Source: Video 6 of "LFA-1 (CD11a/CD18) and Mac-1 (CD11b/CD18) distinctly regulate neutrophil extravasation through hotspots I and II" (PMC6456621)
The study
The authors use two-photon intravital microscopy and electron microscopy in mice to study how neutrophils leave blood vessels during inflammation, and what the integrins LFA-1 and Mac-1 do in this.

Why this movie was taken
It is the second of two movies following individual neutrophils at the vessel wall during extravasation. It shows the exposed cremaster muscle of a live, anaesthetised LysM-GFP mouse, with the vessel stimulated by the bacterial peptide fMLP. Green is GFP, marking neutrophils. Red marks the blood vessel; it is probably Texas Red-dextran injected into the blood, which fills the vessel interior, but the caption does not name the dye. The layers of the vessel wall outside the lumen are not separately labelled. Single panel. The methods give z-stacks with 1 µm steps to 25–30 µm depth, every 30 s; the printed clock (h:min:s) runs from 0 to 19 min over 39 frames. Scale bar 20 µm.

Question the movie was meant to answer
Where are neutrophils relative to the vessel during extravasation, and how do their position and shape change over time?

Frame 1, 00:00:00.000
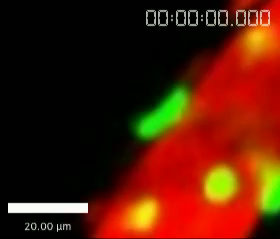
An inflamed vessel in the cremaster muscle is recruiting neutrophils, and its width of a few tens of micrometres suits a postcapillary venule, the usual exit site. The wall comprises endothelium, basement membrane and pericytes, all unlabelled here, so the edge of the probable plasma dye marks only the lumen boundary. In other work, fMLP acts through formyl peptide receptors to activate neutrophil integrins. In surgically exposed cremaster muscle, fMLP-triggered arrest depended on LFA-1 and ICAM-1 but not on Mac-1 (PMC3203087), whereas Mac-1 is linked more to the later crawling and crossing (PMC3603207). The movie tests where neutrophils sit during this passage and how they reshape, though it doesn't manipulate either integrin.

Recruitment is already under way. One GFP-bright neutrophil, about 17 µm long and 6 µm wide, lies flattened along the outside of the lumen with almost no dye overlap. It has probably crossed the endothelium and is held beneath it, perhaps against basement membrane or pericytes, but its crossing wasn't filmed. Another neutrophil is round, about 9 µm across, and its GFP overlaps the dye, as expected of a cell in the lumen that has not spread. If this is a z-projection, it could instead lie above or below the vessel. At the opposite wall a neutrophil spans the lumen edge, part of it over the dye and part beyond, so it may be caught crossing or lie obliquely in the wall.

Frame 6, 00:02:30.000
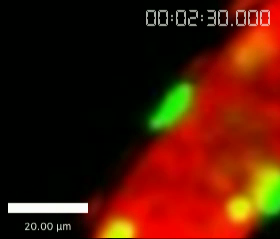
The neutrophil outside the lumen is repositioning along the vessel rather than heading into tissue. For two minutes its bulk sits at one end and even pushes out about 2 µm, behind a narrow, nearly stationary extension at the other end. Then, within 30 s, the bulky end tapers and draws in 5–6 µm while the bulk shifts into the extension, shortening the cell from about 18 to 14–15 µm by 02:30. This fits a body following an established front: probably actin holds the front while a sudden myosin contraction pulls up the rear. It still hugs the lumen edge, consistent with confinement in the outer wall.

Over the lumen, two neutrophils creep along the vessel at roughly 3–4 µm/min in opposite directions. If both are inside, at least one is crawling against blood flow, so its movement must be active and anchored, probably through integrins. Others appear for only one frame, including elongated signal at 01:00, probably rolling or passing cells smeared during the scan. The round cell shifts and is gone by 02:00, so it was not stably arrested here.

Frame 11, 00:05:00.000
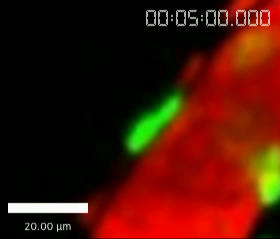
The neutrophil outside the lumen reverses direction, so the end drawn in by 02:30 becomes its new front. It first compacts to about 14 µm at 03:30, then pushes that end along the vessel by roughly 9 µm in 90 s, stretching to about 19 µm. Once the front is established, the bulk flows into it and the opposite end thins, retracting about 3 µm after 04:00. Actin-driven protrusion is probably now outpacing myosin-driven rear retraction, perhaps because the rear still adheres. My earlier "established front" was therefore only temporary.

This back-and-forth along the lumen edge resembles the subendothelial crawling described in other venules, where neutrophils move along pericyte processes before leaving through preferred exit sites (PMC9672103). The waist could mark a tight passage or just a lagging uropod; no breach into tissue is visible. A faint dye strip outside the lumen, in line with the cell, may be plasma in the outer wall or a neighbouring small vessel.

Other neutrophils are also at the wall. A dim one overlapping the dye farther along the near wall creeps back about 5 µm by 03:30, then begins to return, so it too seems to search rather than drift with flow. At the opposite wall, GFP clear of the dye appears at 03:30–04:00 beside the cell spanning the edge, so another neutrophil is probably already outside there. A rounded neutrophil next to them stretches against its neighbours at 04:30 and is no longer distinct by 05:00.

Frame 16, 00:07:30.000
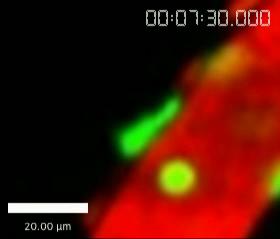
The neutrophil outside the lumen keeps its new polarity but makes little headway, because its thin rear stays put. By 06:00 its bulk has moved into the front, leaving a tail only 3–4 µm wide. The front then draws back about 3 µm as the body rounds at 06:30, and by 07:30 it has re-extended, broad and blunt, restoring a length near 20 µm. Front protrusion and contraction probably work against a rear that is still adherent or caught in the outer wall. In other intravital work, the uropod stays trapped at the basal side of endothelial junctions until its integrins close (PMC10431918); slow detachment here could likewise involve LFA-1 or Mac-1, but this movie can't tell. The broader front remains beside the vessel, so there is no clear exit into tissue.

Inside, round neutrophils appear at different places for single frames, two of them against the lumen face beside the first cell at 05:30 and 06:30. This is consistent with rolling or brief arrest, though 30 s sampling can't link them. By contrast, the dimmer neutrophil creeps about 7 µm along the vessel toward the first cell and about 3 µm nearer the lumen edge, roughly 3 µm/min, elongating as it arrives. It is probably crawling on the endothelium; no crossing is visible.

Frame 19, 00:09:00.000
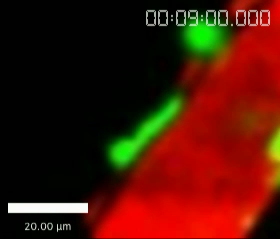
A second neutrophil now appears to cross the endothelium. The dim cell that had crept to the lumen edge sends a lobe beyond it at 08:00. By 08:30 it straddles the edge, one part outside and one still overlapping the dye. At 09:00 it is a bright, rounded body about 10–11 µm across outside the lumen, leaving only faint GFP at the edge. Most of the cell thus emerged in 60–90 s, probably as actin drove a front through a junction or the endothelial cell itself, and myosin squeezed the body after it. The cell was dim all along and brightened sharply as it emerged, so it probably moved into the imaged plane. Its path may be oblique, and it could have crossed the upper or lower wall earlier. No obvious dye escapes, consistent with endothelium sealing around the cell.

The first neutrophil stretches to about 23 µm: its bulk collects in a bulbous front that advances 3–4 µm along the vessel, while its rear stays fixed. This strengthens the case for rear anchorage. Its outer flank gains almost nothing, so no exit into tissue is shown.

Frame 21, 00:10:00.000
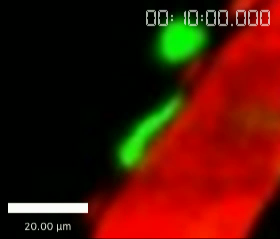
The second neutrophil completes its emergence and keeps moving outward. By 09:30 the faint GFP at the lumen edge is gone, so its rear has probably detached and been drawn in. The cell turns angular, with a blunt corner trailing toward the vessel, then rounds up to about 11–12 µm across. In 60 s it travels 5–6 µm, partly along the vessel toward the first neutrophil and 2–4 µm away from the vessel, beginning to open a narrow dark gap beside the lumen. It may be heading beyond the pericyte layer, but without labelled basement membrane that is a guess.

The first neutrophil does the opposite. Its outer flank draws in about 2 µm by 10:00 and the front turns back alongside the lumen, so it presses closer to the vessel rather than away from it. Its rear stays in place while thinning and dimming, as if cytoplasm were draining forward from a still-anchored tail. Neutrophils at the same vessel thus differ greatly in how long they linger in the wall, perhaps depending on local gaps or rear release.

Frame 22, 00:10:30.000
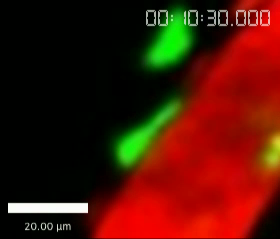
The second neutrophil, having rounded up outside the lumen, now repolarises and moves farther from the vessel. In 30 s it stretches from about 12–13 to 16 µm, pushing out a tapered lobe on its outer side, toward the first neutrophil's end of the vessel, and drawing the opposite end into a narrower extension. Its vessel-facing side retreats about 2 µm, widening the gap to the lumen to roughly 3 µm. Actin is probably building a new front while myosin pulls in the flank. The widening gap supports passage beyond the pericyte layer, but its long axis still runs roughly parallel to the vessel, so it may be following tissue fibres or the outer wall.

The first neutrophil makes almost no headway. Its bulk gathers into a front about 7 µm wide, sharpening the boundary with a 3 µm-wide tail whose tip has slipped only about 1 µm, so the rear is still mostly held.

Near the opposite wall, a two-lobed GFP signal overlapping the dye newly appears, probably one or two arriving neutrophils.

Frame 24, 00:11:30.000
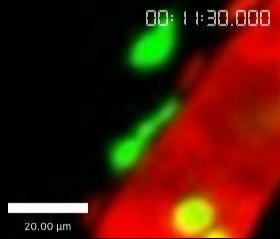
The second neutrophil is choosing a direction outside the vessel. At 11:00 it extends two competing lobes, one outward and one toward the first neutrophil's rear. By 11:30 the latter is gone and the cell is a teardrop, with its broad end facing away from the vessel and its narrow end trailing. Its bulk has shifted about 4–5 µm. Actin probably builds both lobes until one wins and myosin helps withdraw the other. The guiding cue is unknown, but the wider gap strengthens the case that the cell has left the wall.

The first neutrophil still hugs the lumen edge. Its front gains about 2 µm while its rear tip barely moves, stretching the cell to roughly 23 µm. A swelling near the rear tip at 11:00 is followed by one mid-cell at 11:30, perhaps cytoplasm or a nuclear lobe squeezing forward.

The two-lobed signal at the opposite wall vanished by 11:00, so it wasn't stable arrest. A round neutrophil about 10 µm across, probably intraluminal and not spread, appears at 11:30 with another beside it.

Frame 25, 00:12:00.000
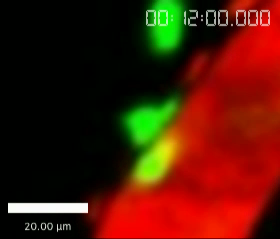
The first neutrophil gives up its advance: its front draws back about 8 µm in 30 s while the thin end beside the lumen barely moves, and the cell shortens from about 22 to 15 µm. Its bulk is now a triangular body with one corner pointing about 2 µm farther from the vessel. The front's hold probably failed and myosin contraction pulled the body toward the still-anchored tail. The outward corner may be a new probe of the outer wall.

A third neutrophil, about 13–14 µm long, now lies along the lumen edge beside it. Dye overlap and a narrow dark seam between the cells suggest an intraluminal cell spreading on endothelium. It may be the round neutrophil now gone from about 16 µm away, which would fit rolling, but 30 s sampling cannot link them.

The second neutrophil elongates and moves several micrometres along the vessel, out of the field, at similar distance from the lumen. It leads with the narrow end I called trailing, so that polarity was misread or has reversed.

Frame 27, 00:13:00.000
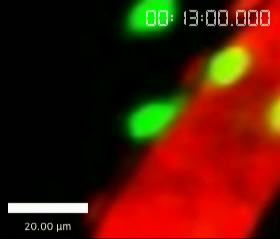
The second neutrophil turns away from the vessel. It broadens at 12:30, and by 13:00 it has pushed a lobe about 6 µm outward from its earlier flank, while the end nearest the first neutrophil draws back about 4 µm. Its nearest point now lies about 10 µm from the lumen. Actin is probably building a new front and myosin clearing the old side, which strengthens the case for entry into tissue, although part of the cell is out of view.

The first neutrophil withdraws its outward corner by 12:30, so that probe did not become an exit. By 13:00 its bulk flows toward the thin end, which thickens and advances about 1 µm along the lumen edge. This may be another polarity reversal, making the former tail the front.

The third neutrophil becomes more compact at 12:30 and is gone by 13:00, leaving the lumen edge smooth with no GFP outside, so my suggested spreading was only brief adhesion. A rounded neutrophil about 10 µm across appears roughly 30 µm away along the same wall; it could be that cell released and rolling, or a new arrival.

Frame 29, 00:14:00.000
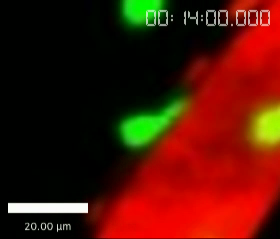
The first neutrophil stays beneath the endothelium and returns to its former front, so the polarity reversal I suggested at 13:00 did not hold. By 13:30 its bulk moves away from the thin end and bulges outward again by about 1 µm, and by 14:00 it has shifted 2–3 µm along the lumen edge. The thin end barely moves and narrows to a dim 2–3 µm tail, stretching the cell from about 16 to 18 µm. Actin probably drives the broad end forward while adhesion or a tight spot in the outer wall holds the tail. The cell repeatedly returns to this tethered shape without leaving the vessel.

The second neutrophil broadens briefly at 13:30, then withdraws its vessel-facing side by about 4 µm and compacts. Its nearest point is now about 14 µm from the lumen, farther than a thin venular wall should reach, so it has probably entered perivascular tissue.

The rounded neutrophil at the near wall is gone by 13:30, so it wasn't stably arrested. Near the opposite wall, one overlapping the dye persists and edges about 4 µm into view, slow enough for anchored crawling rather than rolling.

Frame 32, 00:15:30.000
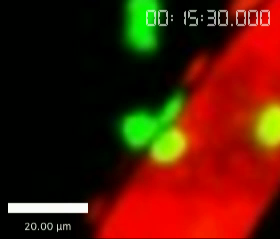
The first neutrophil makes one last 2 µm advance at 14:30, then stops and redistributes its contents between its two ends, still beneath the endothelium. By 15:00 it is a dumbbell, with a narrow neck between its main body and the lumen-hugging tail. By 15:30 the body rounds up to about 9 µm and draws back about 2 µm, while the tail thickens and brightens. Myosin contraction is probably squeezing cytoplasm through the neck, which may mark a tight spot in the outer wall. The tail is thus a living anchor that can refill, not a dying remnant.

A round neutrophil overlapping the dye appears against the lumen face beside that neck at 15:30, apparently separated from it by endothelium. Another at the opposite wall lasts only through 15:00; the two can't be linked. The persistent opposite-wall neutrophil turns angular, then rounds, staying within about 2 µm, so it is firmly adherent.

The second neutrophil extends 5–6 µm back toward the first, mostly after 15:00. Its outward movement was therefore not steady, and it is probably searching tissue.

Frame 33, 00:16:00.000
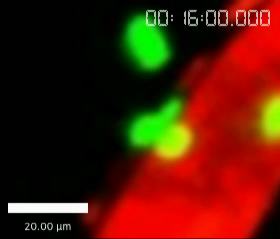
The first neutrophil pulls itself together beneath the endothelium. Its rounded body moves about 2 µm, mostly toward the lumen edge, the neck widens and the tail tip draws in about 1 µm, shortening the cell modestly from roughly 18 to 16–17 µm. Myosin is probably contracting the whole cell, and the tail's hold is slipping slightly. The neck was therefore not a fixed constriction, which weakens my tight-spot idea.

The round neutrophil stays at the lumen face for a second frame, shifting only 1–2 µm, so it has arrested at least briefly. The dark seam between it and the first cell has closed, but its dye overlap remains. The two cells are probably pressed against opposite sides of thin endothelium, or overlap in projection; crossing isn't shown. The opposite-wall neutrophil creeps about 2 µm.

The second neutrophil returns about 4–5 µm toward the first and tilts a corner toward the vessel, supporting a search of the perivascular tissue rather than steady departure. Whether its neighbour draws it back is unknown.

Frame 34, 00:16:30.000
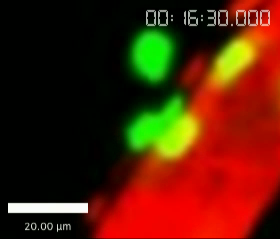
The round neutrophil on the lumen face begins to spread along the endothelium, from about 9–10 to 13 µm long. One end holds while the other advances about 3 µm along the vessel. This third consecutive frame of contact strengthens the case for arrest giving way to anchored crawling, probably with integrins gripping as actin extends the front. Its dye overlap persists and no separate GFP lobe emerges outside, so crossing still isn't shown.

The first neutrophil, across the lumen edge, re-extends by 1–2 µm, so its contraction was brief. The second travels another 3–4 µm toward it: its far end draws in as a narrower tip leads, supporting perivascular searching.

Another neutrophil, about 13 µm long, appears along the same wall about 24 µm from the spreading cell. Its shape fits adhesion, but a single frame cannot exclude rolling. The opposite-wall neutrophil has almost vanished, so its firm adhesion probably ended, or it crawled out of view.

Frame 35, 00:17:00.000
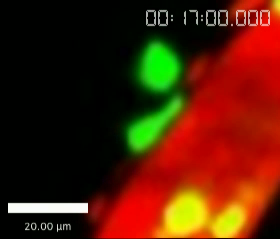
The neutrophil spreading on the lumen face lets go instead of crossing. By 17:00 its GFP has left the smooth lumen edge, and none has been added outside, so my reading of arrest giving way to anchored crawling was premature: this was adhesion lasting about a minute. Its integrin bonds probably failed under flow. The elongated neutrophil farther along the wall has also gone, while two others now overlap the dye, one round and about 10 µm across, roughly 19 µm from the lost cell's position. One could be the released cell, but 30 s sampling cannot link them.

The first neutrophil, by contrast, holds its place beneath the endothelium. With its neighbour gone, it shows a club shape about 18 µm long, with a bulky front and a dim, 3 µm-wide tail whose tip has hardly moved, fitting the tethered posture seen before.

The second neutrophil moves another 3 µm toward the vessel, coming within 1–2 µm of that tail. It is still searching beside the vessel, though whether it senses its neighbour is unknown.

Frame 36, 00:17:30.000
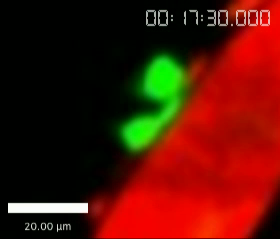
The second neutrophil returns to the outer vessel wall and meets the first cell's tail. It moves about 3 µm toward the tail, compacts from roughly 13 to 11 µm long and points a blunt corner at the faint dye strip beside the vessel. The first cell's tail tip stays nearly in place, so the second cell closed the gap. Their GFP now joins, but that could be contact or overlap in depth below the resolution, not fusion. Its earlier excursion left it about 14 µm clear of the lumen, so it probably did pass the pericyte layer and has come back to the wall from outside; without a pericyte label, whether both cells now share one layer is unknown. Neutrophils elsewhere attract each other with LTB4 (PMC7372224), but chance contact is equally possible here.

The first neutrophil stays tethered: its bulk broadens about 1 µm outward while its thin, now curved tail follows the lumen edge.

Both neutrophils over the lumen are gone, so neither was stably arrested there.

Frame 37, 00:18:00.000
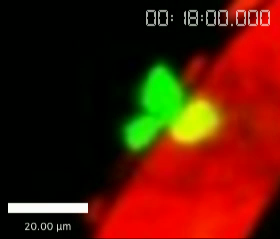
The second neutrophil now pushes inward along the outer wall instead of just touching its neighbour. Its vessel-side end extends about 6 µm over the first cell's tail while its far end draws in about 2 µm, stretching it from roughly 11 to 15 µm and closing most of the dark gap between them. Actin probably drives this front toward the lumen edge. The first cell's bulk barely moves, but its tail can no longer be told apart: it may be hidden by the second cell, drawn in, or refilled, so part of the added GFP could belong to it.

Inside, a neutrophil about 13 µm long by 9–10 µm wide newly appears against the lumen face beside this junction, its strong dye overlap fitting an intraluminal cell or one overlying the vessel. Neutrophils have touched this stretch of wall before, at 05:30, 06:30, around 12:00 and from 15:30, then left. Local endothelium may be especially adhesive, perhaps rich in ICAM-1, but single-frame contacts elsewhere along the same wall, as at 06:00, 13:00 and 16:30, make coincidence just as likely. One frame shows neither stable arrest nor crossing.

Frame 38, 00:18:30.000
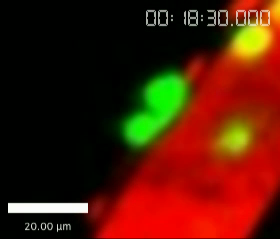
The two neutrophils outside the lumen now flatten together along the outer wall instead of the second cell pushing farther inward. The second cell's outer tip draws in about 2 µm, and it rounds to roughly 10 µm across, probably as myosin contracts its trailing side. A curved band of GFP now follows the lumen edge between the two cells, with a notch on its outer side. This band could be the first cell's tail, no longer hidden, or the second cell's front spreading beneath the endothelium; their joined GFP, about 22 µm long, can't settle which. The first cell's bulk rounds slightly but stays put, so it is still held there.

The neutrophil at the lumen face is gone, leaving a smooth edge and no third body outside, so it let go without crossing. Two others now overlap the dye, about 11 and 24 µm from that spot. Either could be the released cell or a new arrival. Repeated brief landings here still permit a locally adhesive endothelium, but none has become lasting arrest.

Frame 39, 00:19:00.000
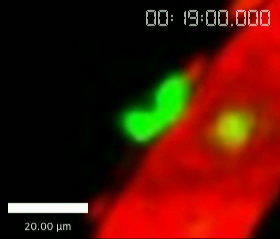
The second neutrophil draws in its outer side and flattens against the outer vessel wall, so its rounding at 18:30 was brief. Its outer flank retreats about 3 µm, narrowing it from roughly 10 to 7 µm, while its end by the dye strip stays put. The GFP band joining it to the first cell thickens and the notch opens into a wide angle. Myosin is probably squeezing cytoplasm from the flank into the part held along the lumen edge. The first cell's bulk barely moves, and the boundary between the cells remains unresolved.

Inside, one neutrophil has left the wall. Another round one lies about 3 µm from the previous position of a similar cell, fitting slow crawling, though replacement is possible.

The movie thus ends with both extravascular neutrophils beside the lumen, by different routes. The first never left the wall region in 19 min, in line with the roughly 20 min of crawling along pericytes reported elsewhere (PMC9672103). The second emerged within about 90 s and soon moved well clear of the lumen, yet came back, so getting out of the vessel did not commit it to leaving.

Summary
In this venule-like vessel, fMLP-activated neutrophils probably use integrins to hold the endothelium, then actin and myosin to squeeze through the wall. Neutrophils overlapping the dye mostly stayed only briefly; a few crept slowly, fitting anchored crawling. The first neutrophil was outside the lumen from 00:00, so its crossing wasn't filmed. For 19 min it shuttled along the lumen edge, probably under the endothelium, shortening to about 14 µm (03:30) and stretching to about 23 µm (09:00). From about 05:00 its thin tail mostly held one site, and outward bulges at 12:00 and 13:30–15:30 withdrew. A second, dim neutrophil searched back and forth along the vessel, crept to the lumen edge by 07:30, straddled it at 08:30 and was outside by 09:00–09:30. It moved away until about 14:00–15:00, opening a gap of roughly 14 µm, so it probably left the wall. It then turned back, met the first cell by 17:30 and flattened against the vessel by 19:00. Emergence was thus quick, but one cell stayed in the wall region throughout and the other returned to it.

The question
The movie answers this partly. It shows neutrophils overlapping the lumen (00:00, 13:00), some spanning its edge (opposite wall, 00:00; second neutrophil, 08:30) and two outside the near wall (09:30 onward), plus one glimpsed outside the opposite wall (03:30–04:00). Shape varied with position: cells over the lumen were mostly round, whereas the first extravascular cell was elongated along the lumen edge, with a broad front and thin tail (10:00, 17:00). The second rounded after emerging (10:00), became lobed or tapered away from the vessel, and flattened on its return (19:00). The authors' caption describes neutrophils embedded in the endothelial basement membrane, and the first cell's flattened, tethered shape fits that. Because endothelium, basement membrane and pericytes are unlabelled here, the layer holding each cell is inferred. Depth overlap can mimic contact, and the second cell's dimness before 08:00 means it could have crossed above or below the imaged plane. The movie doesn't test LFA-1 or Mac-1.

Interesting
1. The first neutrophil's tail kept nearly one position while its body advanced and recoiled. It could be an integrin-anchored uropod, as when CD31 loss leaves neutrophil uropods stuck to the outer vessel wall (PMC10431918), or a tail caught in the wall. The tethering is fairly certain, its cause is not. Labelling pericytes and basement membrane, and blocking LFA-1 or Mac-1 separately after crossing, would help.

2. The second neutrophil reversed from about 14 µm away and joined the first. This could reflect LTB4 signalling between neutrophils, a chemokine-rich wall site or chance. The return is clear, attraction is only a guess from one pair. BLT1-deficient cells and many tracked pairs could test it; differently coloured neutrophils would resolve their boundary.

3. Neutrophils touched the lumen face beside the first cell at 05:30, 06:30, 12:00–12:30, 15:30–16:30 and 18:00, then left. Similar contacts occurred elsewhere along this wall (06:00, 13:00, 16:30, 18:30), so landing there was not clearly special, although the only bright cells seen to stay for consecutive frames after 05:00 at the near wall were beside the first cell. The endothelium there may be more adhesive, or altered by the cell beneath. My confidence is low, with so few landings and 30 s sampling. Faster imaging with ICAM-1 labelling could compare landing rates and dwell times with chance.

